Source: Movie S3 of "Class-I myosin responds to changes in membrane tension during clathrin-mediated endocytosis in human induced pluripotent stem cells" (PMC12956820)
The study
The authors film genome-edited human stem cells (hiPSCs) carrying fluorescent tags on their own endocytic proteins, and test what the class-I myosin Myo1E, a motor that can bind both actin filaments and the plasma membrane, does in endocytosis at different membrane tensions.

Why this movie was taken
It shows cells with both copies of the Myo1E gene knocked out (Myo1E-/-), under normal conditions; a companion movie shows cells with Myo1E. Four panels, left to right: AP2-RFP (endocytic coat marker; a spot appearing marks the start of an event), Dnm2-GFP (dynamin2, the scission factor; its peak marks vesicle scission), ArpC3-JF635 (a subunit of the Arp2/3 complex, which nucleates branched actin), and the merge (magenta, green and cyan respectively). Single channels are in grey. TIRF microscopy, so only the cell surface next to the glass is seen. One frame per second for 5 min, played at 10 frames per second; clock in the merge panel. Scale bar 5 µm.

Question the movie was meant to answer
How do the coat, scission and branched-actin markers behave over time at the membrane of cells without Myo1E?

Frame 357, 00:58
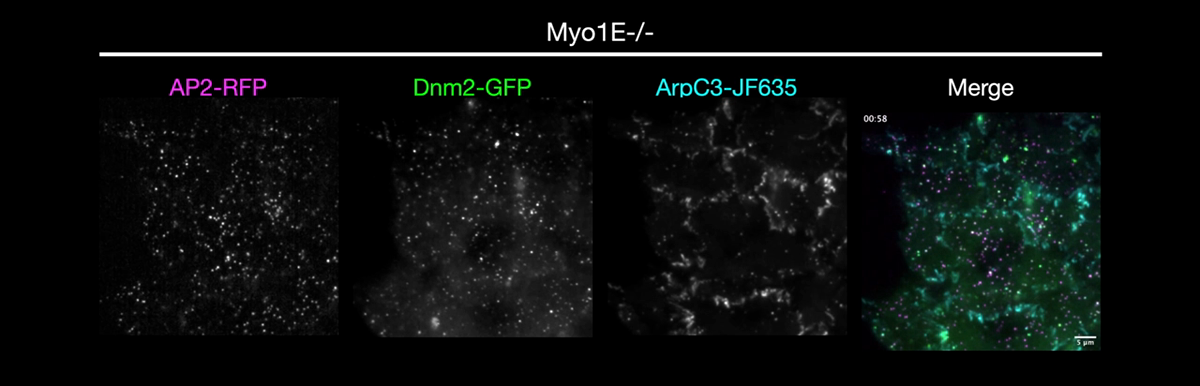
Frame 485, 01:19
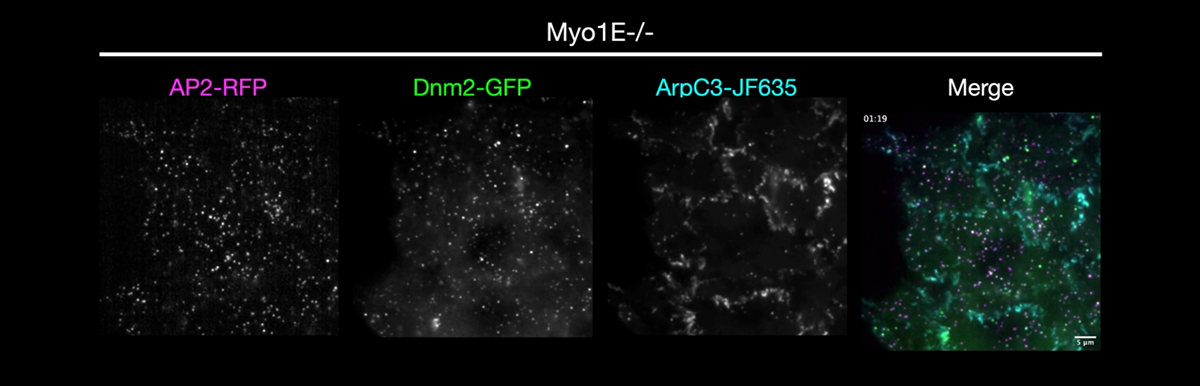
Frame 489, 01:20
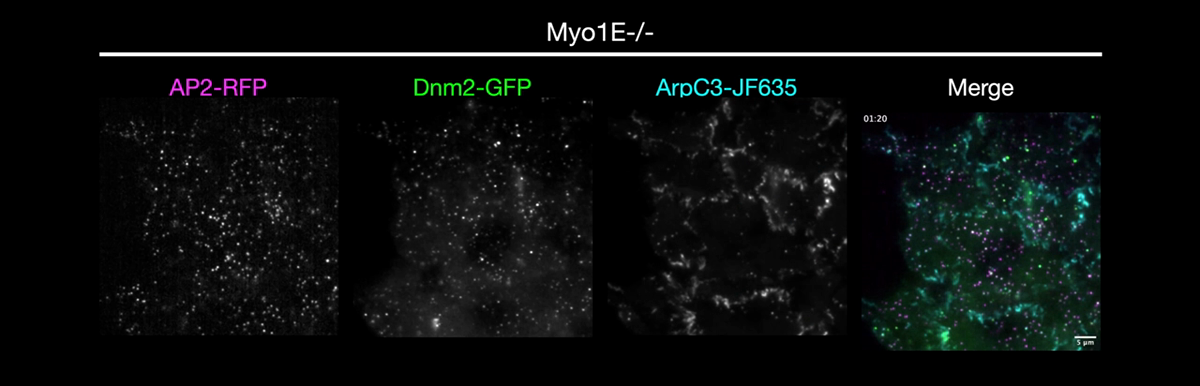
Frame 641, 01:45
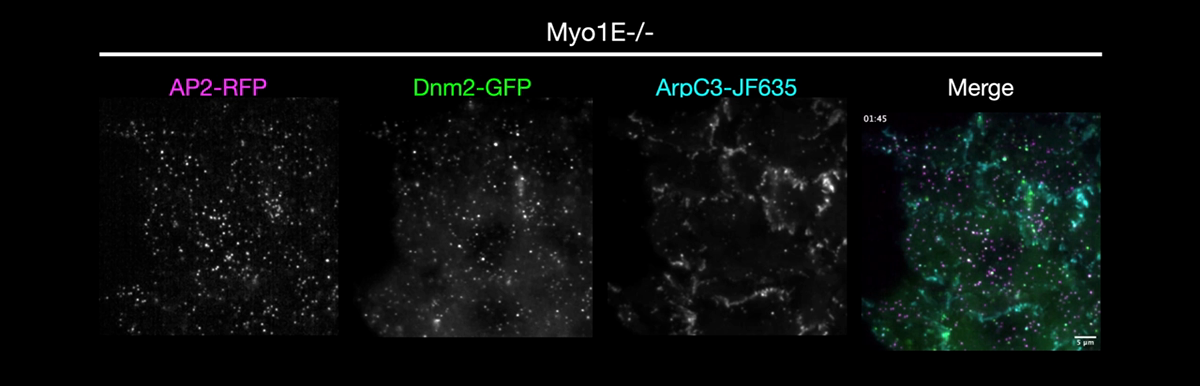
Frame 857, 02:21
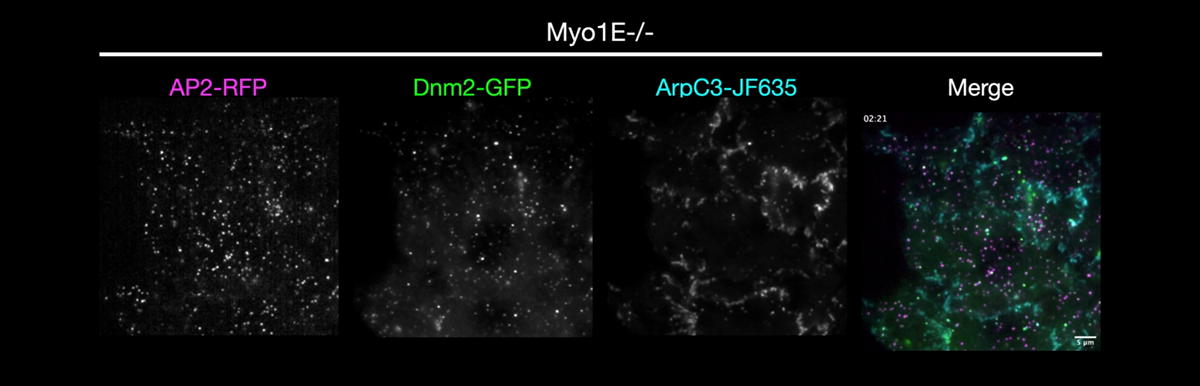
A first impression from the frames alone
At actin-bearing pits the coat signal goes well before dynamin, and branched actin goes last. Seen (earlier notes and sheets): at both sites AP2 fades first, Dnm2 several to many seconds later, and ArpC3 last. Two sites without visible ArpC3 lost AP2 and Dnm2 nearly together. Known: TIRF dims anything that moves away from the glass, and actin can elongate necks when scission is slow. Inference: without Myo1E, branched actin at some pits may draw the bud inward on a lengthening neck. The coat would then leave the evanescent field while dynamin and Arp2/3 stay at the neck, so membrane is deformed but scission is delayed. Alternatives are early uncoating, weak AP2 lost in noise, or an abandoned pit. The contrast between sites with and without ArpC3 rests on very few events.

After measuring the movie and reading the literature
Coat-first exit is real but rare
In a movie of cells lacking the motor Myo1E, one bright endocytic spot lost its coat about 14 s before dynamin and 19 s before branched actin, but such long gaps occurred at only 6 of 36 spots with actin and 6 of 50 without, so the idea that actin stretches a neck and delays pinching-off is not supported.

No test here can time scission or see a neck; that must be said first. What can be tested is whether coat-first exit is typical of actin-bearing pits, and it is not.

The reader saw, without Myo1E, pits where the coat marker vanishes first, dynamin later and branched actin last, and proposed that actin draws the bud inward on a lengthening neck while scission waits.

One of the two named pits is as described. The isolated site loses half its AP2 at 96 s, dynamin at 110 s and ArpC3 at 115 s. Panels play in step to about 1 s and nearby coats stay bright. This pit is exceptional: the brightest dynamin of 133 events, with a weak coat. Another, unnamed pit behaves similarly. My best match to the second named site does not: coat and dynamin fade together beside a newly appearing dynamin spot.

Across the movie, dynamin outlasts the coat by a median 0.8 s at 36 pits with ArpC3 and 0.3 s at 50 without (p=0.27; interval of the difference -0.3 to 0.8 s). Gaps above 5 s occur in 6/36 and 6/50. That meets the reader's first refutation. The knockout in 300 mOsm medium also shows no difference in medians.

Some numbers lean the other way. Pooling the two isotonic knockout movies, long gaps are 10/65 with ArpC3 and 10/121 without (p=0.14), and 3/51 in matched controls (p=0.14). Control cells at 75 mOsm show 7/15 versus 10/53 at one cut-off (p=0.04) but not at others. An early, abandoned definition found an actin-linked gap in wild type. A small effect is therefore not excluded, but none is specific to the knockout.

The simplest account is normal scission with a variable actin tail, seen on average in both genotypes, plus rare atypical pits. At the striking pit dynamin peaks as the coat fades, which the authors' convention calls scission; this is inference, and its late abrupt dynamin loss is unexplained.

The paper reports longer ArpC3 lifetimes without Myo1E, but unchanged AP2 and dynamin lifetimes and no loss of transferrin uptake in the clone used. I found no coat-to-dynamin interval by ArpC3. The nearest work, in the same cell design, places the actin-linked stall before coat loss.

One unplanned lead: at actin-bearing pits control coats outlast dynamin by about 3 s, knockout coats do not. It depends on threshold and signal and on single fields; I give it 7%. The authors' 24-25 movies per genotype could settle it.

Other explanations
1. Actin-driven neck lengthening with delayed scission, in Myo1E-/- cells. Against: no ArpC3+/- difference in S3 (p=0.27) or KO 300 mOsm (p=0.92); present in WT. For: site 1 and (174,168); pooled isotonic KO, gaps >5 s 10/65 ArpC3+ versus 10/121 ArpC3- (p=0.14), and KO versus WT at ArpC3+ sites 10/65 versus 3/51 (p=0.14): same direction, not significant, underpowered. At site 1 Dnm2 and ArpC3 centroids stay within about 0.3 px: no lateral elongation; axial stretch is invisible. General account about 7%; site 1 alone about 20%.
2. A tension effect, not a knockout effect: WT at 75 mOsm has gaps >4 s at 7/15 ArpC3+ versus 10/53 ArpC3- sites (p=0.04), but p=0.29 at >5 s, 0.44 at >8 s, 0.27 by rank test, uncorrected, and KO 75 mOsm shows none (2/11 versus 4/42). About 10%.
3. Weak AP2 lost in noise: at site 1 AP2 falls from about 5 to below 0 MAD, so not noise alone there; probably adds to other dim long-gap calls. About 15% as the main cause.
4. Neighbour confusion: about 60% for the site-2 candidate (3 px neighbours).
5. A Dnm2/ArpC3-rich structure that is not a standard pit, or an abandoned pit: fits site 1's high Dnm2 and weak AP2; across isolated sites, however, a higher Dnm2/AP2 ratio goes with a shorter gap (rho -0.28). About 25% for site 1.
6. Panel desynchronisation: excluded above about 1 s.

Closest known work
Nearest: PMC9217951 (opened), Jin et al. 2022, same AP2/Dnm2/ArpC3 hiPSC design. ArpC3 rises with the Dnm2 burst; ArpC3+ sites live longer with an AP2 plateau of about 10 s before scission, read as stalled. Same: slow actin-bearing sites. Different: the stall is with AP2 present, and Myo1E is intact. Left as new: individual sites where Dnm2 and ArpC3 outlast AP2 by more than 10 s; in print I did not find this interval measured, after 5 searches.
PMC3062526 (opened), Taylor et al. 2011: dynamin and actin peak at scission, cofilin and coronin peak after it, clathrin drops after it; CCS disappearance is an imprecise scission marker. Explains an actin tail.
PMC2409078 (opened): in PC12 cells about 70% of dynamin leaves with clathrin, the rest faster. Site 1 differs.
PMC12956820, the source (opened): longer ArpC3 lifetime without Myo1E.
PMC3323523 (abstract in search only), dynamin-actin feedback; not opened.

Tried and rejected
Three event definitions. First (first half-crossing after the Dnm2 peak): KO S3 ArpC3+ -6.4 s (n=4) versus ArpC3- 0.0 s (n=38), p=0.66; WT S2 ArpC3+ +7.3 s (n=7) versus -2.3 s (n=62), p=0.0097, which favours an actin-linked gap but in wild type. Dropped because Dnm2 fluctuates and few ArpC3+ events passed. Second: no ArpC3+/- difference in S3 (p=0.33-0.92 across four variants) or S2 (p=0.05-0.60, ArpC3+ shifted the other way). Third, kept. In WT 300 mOsm the kept definition puts ArpC3+ sites earlier in Dnm2 loss than ArpC3- (-2.7 versus 0.0 s, p=0.011), opposite to the reader's prediction. Thresholds 30/50/70% and a strong-signal subset and Fisher tests at 4, 5 and 8 s were run. Alternative second sites (119,131), (104,207), (61,144) show no clean sequence. Compressed, rescaled movies at about 0.24 µm per px: lags under about 1 s are not interpretable.

